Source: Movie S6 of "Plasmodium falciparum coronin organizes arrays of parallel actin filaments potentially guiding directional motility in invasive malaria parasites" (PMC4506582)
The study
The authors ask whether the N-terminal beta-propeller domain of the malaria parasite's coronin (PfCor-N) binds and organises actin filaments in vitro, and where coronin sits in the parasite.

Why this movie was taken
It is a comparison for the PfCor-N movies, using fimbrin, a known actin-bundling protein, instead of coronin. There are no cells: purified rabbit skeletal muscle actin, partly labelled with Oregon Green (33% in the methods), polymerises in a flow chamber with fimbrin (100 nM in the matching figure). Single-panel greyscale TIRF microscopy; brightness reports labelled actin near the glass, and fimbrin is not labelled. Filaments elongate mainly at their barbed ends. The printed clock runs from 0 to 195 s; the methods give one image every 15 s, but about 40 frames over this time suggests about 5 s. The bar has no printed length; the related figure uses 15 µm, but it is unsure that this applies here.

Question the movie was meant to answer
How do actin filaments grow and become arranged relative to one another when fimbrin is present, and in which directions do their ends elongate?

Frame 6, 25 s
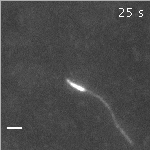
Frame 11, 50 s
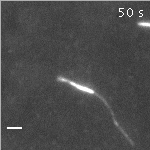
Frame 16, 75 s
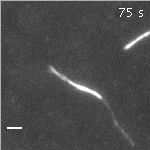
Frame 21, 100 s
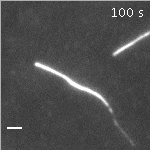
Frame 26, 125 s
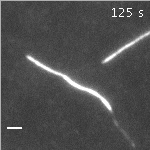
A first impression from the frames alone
The patch that leaps ahead at 95-100 s lies where an inner barbed end growing at the outer tip's rate since 10 s would be. Seen (rough measurement from the sheets): from the compact rod at 10 s to 100 s, the outer tip covers about 105 panel pixels and the leading edge of the new inner patch about 110 along the curve. The two reaches are nearly equal, although the visible inner front had been slower. Inference: leading inward-growing filaments may have elongated at the full barbed-end rate out of view, splayed or above the evanescent field, and then come down. This would make the antiparallel growth symmetric about one origin, so the 'slower inner front' would report trailing or visible filaments and not slower polymerisation. The notes describe the leap but not this symmetry. After 100 s the inner edge does fall behind, so full-rate growth is not sustained in view.

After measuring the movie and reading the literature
Patch ahead of actin front lands, then stalls
In one fimbrin–actin bundle, a bright patch appears ahead of one end and briefly lies as far from the bundle's start as the opposite tip does, but its edge then stays still for about 35 seconds, which fits actin dropping into view better than a hidden end growing at full speed.

The decisive test, imaging above the evanescent field, cannot be run on these data, and the only stand-in, haze ahead of the front, showed nothing before 95 s. What follows about hidden actin is inference from one bundle.

That bundle is the antiparallel case of the paper's Figure 5d: a rod forms near the tip of an older filament and lengthens both ways. The first reader noticed that a patch ahead of the inner front at 95-100 s lies as far from the origin as the outer tip, and proposed inward barbed ends growing unseen at full speed.

The equality at 100 s is real: outer tip 47 px, patch edge 46, continuous front 39. Three measurements weaken its meaning. The visible front was only mildly slower, 0.392 against 0.441 px/s over 15-90 s, with nearly a common start. The patch is already at 45.5-46 at 95 s, when the outer tip is at 42, so it is too far out until the tip jumps 5 px. And its edge then stays put for about 35 s; a full-rate tip would reach 61 px by 130 s, but the front was at 47.5.

Mirror positions are not a rule. In this movie 2 of 3 static spots lie near one, the third (30 s) does not; chance matches of 0.11 each for the two, on spots picked after looking, are not strong evidence but do count for the reader. In S5, a patch lands at -13 px with the outward front at +25, ahead of an edge that hardly moves for 100 s. So a leap does not require a growing end.

The best account is descent and zippering of actin already made. The patch begins detached and its gap fills within 10 s. One frame after it appears, about 37 px of the outer arm brightens to saturation in 5 s, too fast for polymerisation, with background unchanged. The two events are adjacent, not simultaneous, and the arm may have gained filaments or just approached the glass. A fragment or local touchdown remains possible.

S5's isolated two-ended structure lengthens at 1.0 px/s in total, roughly equally at both ends, so two-way growth is ordinary here. The paper reports it, but no rates, leap or stall in the passages read. Zippering by a bundler is known. Actin-alone controls were not analysed for leaps. Why the front stalled over 105-130 s is unresolved.

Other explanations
1. Hidden full-rate barbed end that landed and then paused (about 15-20%). For: equal reach at 100 s; 2 of 3 spots near the mirror position; S5's isolated two-ended structure lengthens by 1.0 px/s in total, with roughly equal ends. Against: 4-5 px too far at 95 s; edge static for about 35 s; 30 s spot and S5 patch unmirrored.
2. A short fragment from solution, or local touchdown of the older filament, then overtaken by the front (about 15%). For: the 30 s and 150 s spots also appear suddenly and stay put; the older filament is dim (8-15 counts at x=44-45, 70-90 s), so it may be lifted there. Against: 84-98 counts exceeds its usual 30-60, and signal fills back to the front.
3. Very fast polymerisation (under 2%): 7-9 px in one 5 s frame, against about 2.2 expected.
4. Global focus, exposure or splice artefact (under 3%): background and second bundle unchanged.
Stall at 105-130 s: elongation pause, pinned end, or tip out of the field; undecided. Growth resumes from about 47 px without a catch-up jump, which is against simple hiding.

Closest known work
PMC4506582 (opened at passages, checks, and figure 5): the same data; two-way growth reported, no rates, leap or stall in what was read.
PMC9479110 (opened at passages): nearest for mechanism. Fascin bundling zippers filaments together along their lengths (citing Breitsprecher 2011). Different crosslinker and pre-formed filaments.
PMC5404920 (opened at passages): nearest for assay. TIRF of 1.5 µM actin with fimbrin Fim1, elongating barbed ends marked, kymographs of bundle formation; no mirrored leap in the passages read.
PMC6557641 (opened at passages): fimbrin against alpha-actinin; no front kinetics in the passages read.
PMC9478642 (not opened; search entry only): bidirectional crosslinking by plastin.
Left as new: only measured front rates and one leap-then-stall in one published bundle. Pauses in actin growth under TIRF are a memory lead; a check did not find the source.

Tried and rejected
- First tracing and second attempt failed: wrong origin or component, and an empty index. The third was checked by overlay on 20 frames; its outer value at 195 s (124) is a masking failure and its outer slope over 100-195 s is not used.
- Haze ahead of the front as a sign of hidden actin: no rise before 95 s. Against landing, but TIRF would miss actin above the field.
- Patch and arm brightening as one event: rejected as simultaneous; they are one frame apart. My first draft said the same interval.
- S5 mirror test: unmirrored, but that bundle's origin and polarity are uncertain.
- Calibration in µm: bar length uncertain, rates stay in px/s.
- S5 two-ended structure: tips placed with hand guesses, so left/right equality is only approximate.
- Searches for fimbrin front kinetics, trailing ends and pauses gave nothing closer.

